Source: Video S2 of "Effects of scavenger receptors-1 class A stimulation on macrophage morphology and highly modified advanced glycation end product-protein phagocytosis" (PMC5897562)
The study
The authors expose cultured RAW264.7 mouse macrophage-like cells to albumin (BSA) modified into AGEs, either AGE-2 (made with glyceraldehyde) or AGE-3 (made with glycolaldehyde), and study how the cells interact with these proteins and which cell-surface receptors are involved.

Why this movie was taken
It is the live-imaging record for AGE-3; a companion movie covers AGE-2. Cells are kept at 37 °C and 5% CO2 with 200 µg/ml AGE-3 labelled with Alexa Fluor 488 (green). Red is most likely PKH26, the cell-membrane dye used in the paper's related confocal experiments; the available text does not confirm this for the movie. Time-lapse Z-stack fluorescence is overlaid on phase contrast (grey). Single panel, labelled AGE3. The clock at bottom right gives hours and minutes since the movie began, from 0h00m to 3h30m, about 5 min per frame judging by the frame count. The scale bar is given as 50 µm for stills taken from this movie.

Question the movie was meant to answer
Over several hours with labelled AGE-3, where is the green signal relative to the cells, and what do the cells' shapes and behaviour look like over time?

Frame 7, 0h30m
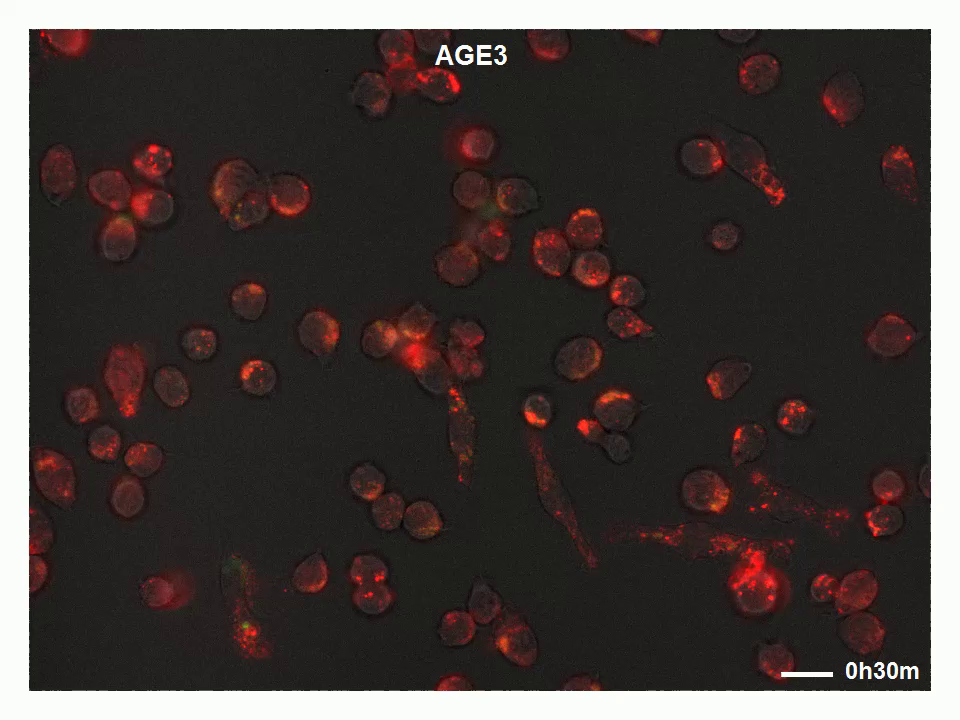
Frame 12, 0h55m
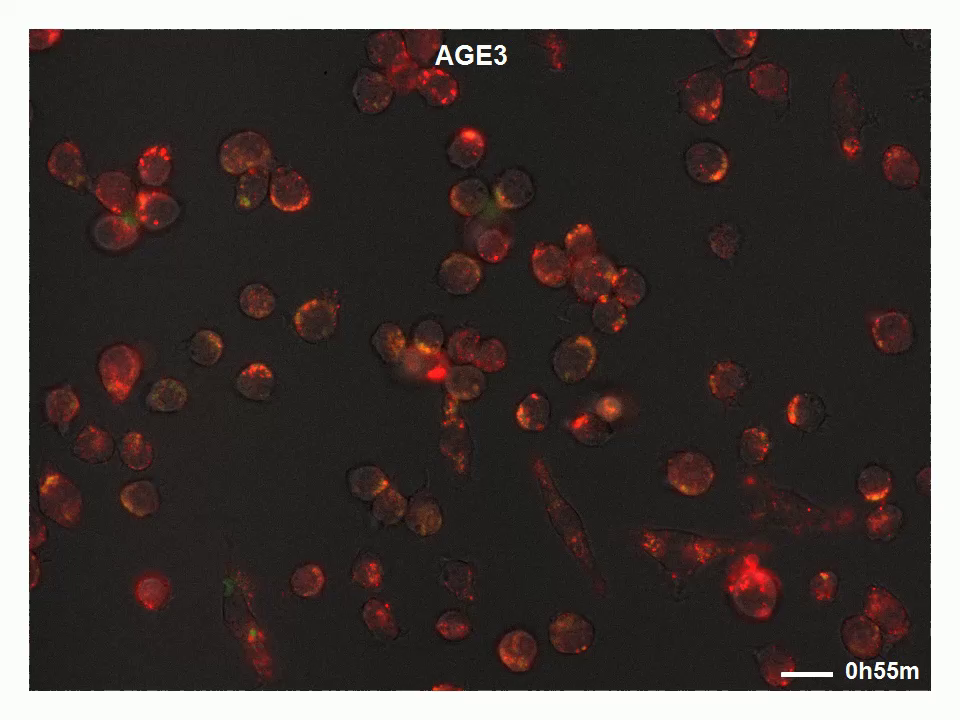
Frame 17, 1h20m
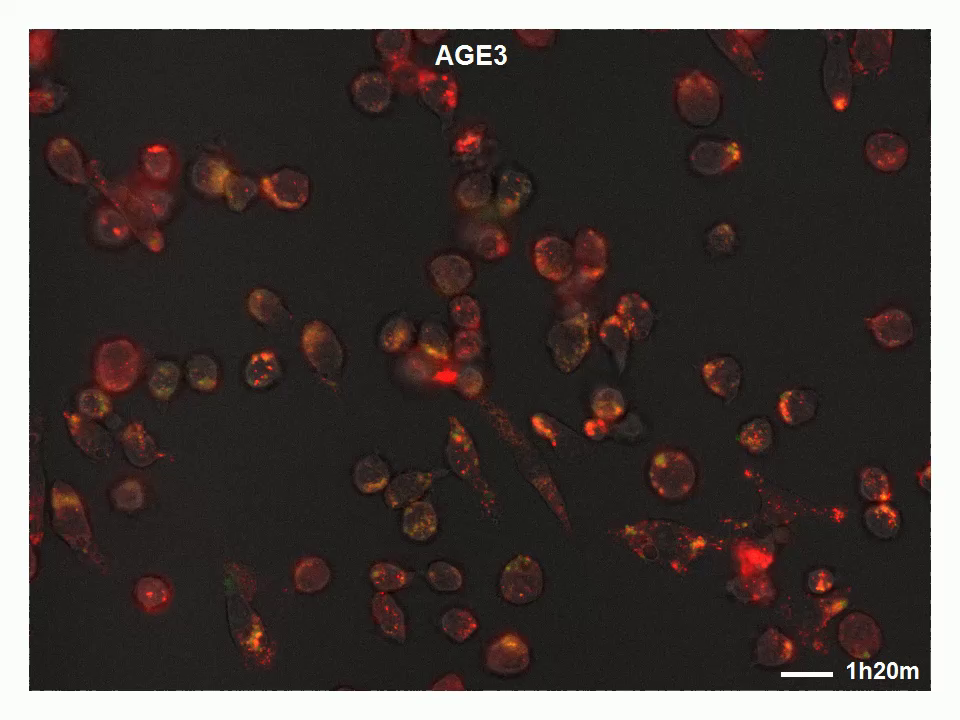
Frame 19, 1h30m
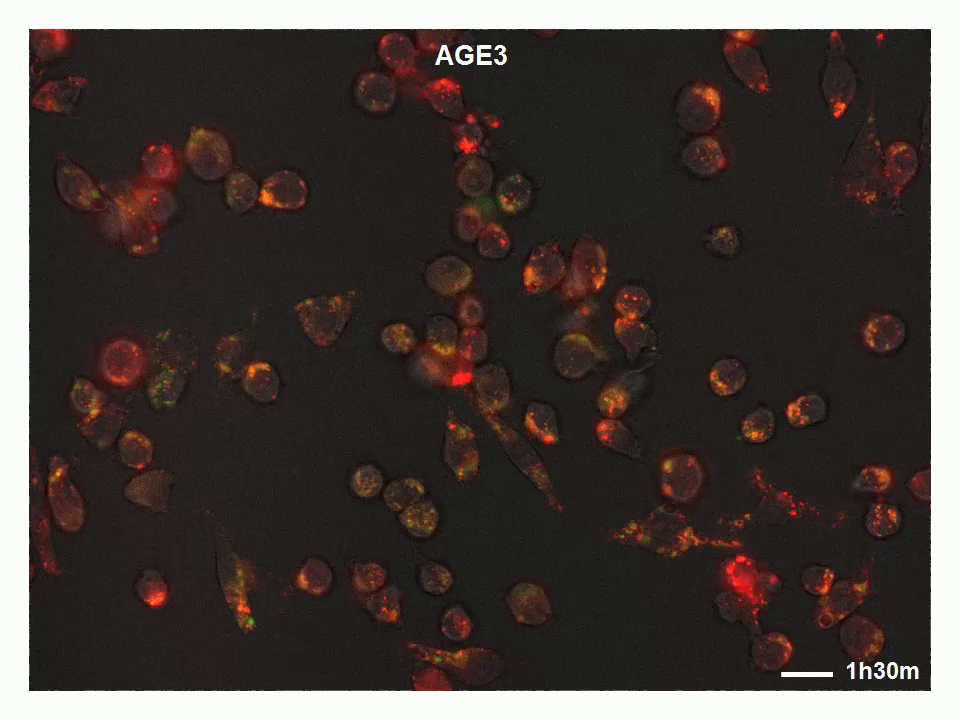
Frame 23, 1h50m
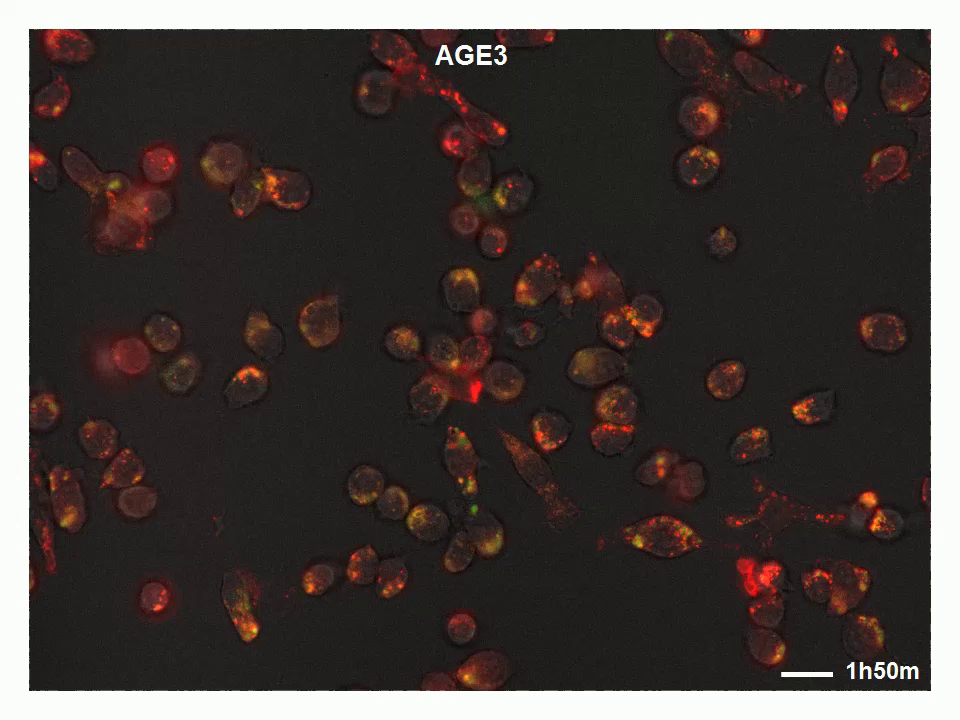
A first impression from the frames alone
A dye-poor AGE-3 deposit is held between a ring of cells for over three hours and carried along by them. Frames: a hazy AGE-3 patch with little membrane dye appears between cells by 0h05m. It grows, stays put until about 2h30m, then travels with the ring of cells and is still present at 3h30m. Bordering cells often hold label at the edge facing it. Established: macrophages facing aggregates too large to engulf can form sealed extracellular degradative compartments (digestive exophagy, described for aggregated lipoprotein). Inference: AGE-3 may form a shared, surface-tethered aggregate that several cells grip and perhaps digest outside themselves, a handling route separate from ordinary endocytosis. Alternatives are a dye-negative dead cell or matrix fragment that binds AGE-3, or an internal compartment seen out of focus.

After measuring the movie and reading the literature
A green clump stuck among several macrophages
One soft green patch among four or five macrophages fills with labelled AGE-3 within about an hour and later shifts roughly as its neighbours do; what it is was not tested, and cell debris binding the label is likelier than a shared digestion chamber.

The tests that would decide what this object is cannot be run: there is no death stain, no acidity or membrane marker, and no z-stack, only an overlay from a wide-field microscope. The evidence is one patch in one movie.

In the upper-central cluster, a soft green patch lies among four or five macrophages. It is real. Its green reaches 15 by 0h30m and 25 by 1h00m, then mostly stays at 17-30, while the brightest cap beside it climbs from 22 to about 100. It is greener than every sampled gap enclosed by cells in 14 of 14 tested frames, although at 3h10m by only 0.1. From 1h30m it is clearly poor in membrane dye, detected in 22 of 25 frames. Before that, red haze covers it and the dye-poor description is not established.

Movement is partly supported. After 2h20m the patch shifts about 120 pixels while the field is steady. Its steps correlate with those of the surrounding red cells (0.70 and 0.66), but matches are modest, one step disagrees and vertical totals differ.

The likeliest identity is a dead-cell remnant or debris that binds AGE-3. The even label, early levelling off and grey rounded body seen late suggest it. Two measurements weaken it. The phase signal exceeds the median control gap in 19 of 20 frames but the 90th percentile in only 8, and the dye-poor area increases from 213 to 385 pixels between 1h45m and 2h55m, which plain saturation would not give, though receding red haze may. An AGE-3 aggregate or a poorly dyed live cell out of focus therefore stay open.

Digestion outside the cells is weakly supported. Caps face the patch for much of the movie, but blur inflates that measure and it fades by 3h20m. Bordering cells hold more green than the field mean in 8 of 9 frames, yet never exceed the 90th percentile of random neighbourhoods. There is no lasting shrinkage.

The AGE-2 movie shows no lasting equivalent. The paper does not mention the patch, although Supplementary Fig. S2b shows it unmarked. Figures 2, 3, 4c, 6b and S3 show AGE-3 in or on cells. Viability was unchanged by AGE, which leaves baseline dead cells possible.

The nearest opened papers show macrophages digesting aggregated LDL and dead adipocytes outside the cell, with acidity and enzymes demonstrated. What is left as new here is only one AGE-3 patch persisting among macrophages, cause unknown.

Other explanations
1. AGE-3 aggregate lodged among cells: 0.22. For: Methods mention dialysis, no filtration or spinning of the conjugate; area rises to 2h55m. Against: a ready-made clump should be bright on arrival; no free clumps elsewhere.
2. Live, poorly dyed cell or process above or below focus: 0.18. For: wide-field Keyence BZ-X710, stacked blurred cells nearby, phase signal weak. Against: no outline or grainy label in 3 h.
3. Shared extracellular digestion compartment: 0.05. For: cells surround it and caps face it for much of the movie; bordering-cell green is above the field mean in 8 of 9 frames. Against: above the random-neighbourhood 90th percentile in 0 of 9, and patch blur inflates it; no lasting shrinkage; no acidity, actin or enzyme test.
4. Blur from caps, display or compression: 0.05. For: wide-field haze, red haze before 1h30m. Against: colour later, kinetics, and 14 of 14 frames above all sampled gaps.

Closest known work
Nearest opened: PMC4813320 (passages). Macrophages including RAW264.7 contact aggregated LDL in acidic extracellular compartments. Same: labelled material outside the cell at the macrophage surface. Differs: deliberate aggregate, membrane and acidity shown. Left as new: only that one AGE-3 patch stayed among macrophages; nothing about mechanism.
PMC4878183 (opened, passages): macrophages digest dead adipocytes in crown-like structures; RAW264.7 used. Same: several cells round one body. Differs: much larger target, enzymes and acidity shown.
PMC7833212 (opened, passages): AGE-3 with RAW264.7; no such deposit in the passages read.
PMC12997214 (abstract only): digestive exophagy of amyloid by microglia. PMC8110618 (abstract only): cyanine dyes cause dead-cell binding; a different dye.
No paper found on AGE deposits among macrophages in six searches.

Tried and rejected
Rejected: blur from caps as the sole source; stage drift; enclosed gaps being green in general; a second lasting patch in either movie.
Against my reading: phase body above control 90th percentile in only 8 of 20 frames; dye-poor area rises after 1h45m; co-motion imperfect; bordering-cell green above the field mean in 8 of 9 frames though never above the 90th percentile; early red above control median.
Corrections to my first draft: 22 of 25 detections, not 23 (the 1h35m hit was elsewhere); dye-poor claimed only from 1h30m.
Other: a control script gave no output and was rerun. Positions in frames 1-4, 13-14, 17 and 36-38 were set by hand; the first frames are uncertain. The 50 µm bar is 52 px, giving cells about 30 µm wide, larger than in Figs 2 and 3, so sizes are in pixels. Hand-chosen thresholds; frames of one patch are not independent.

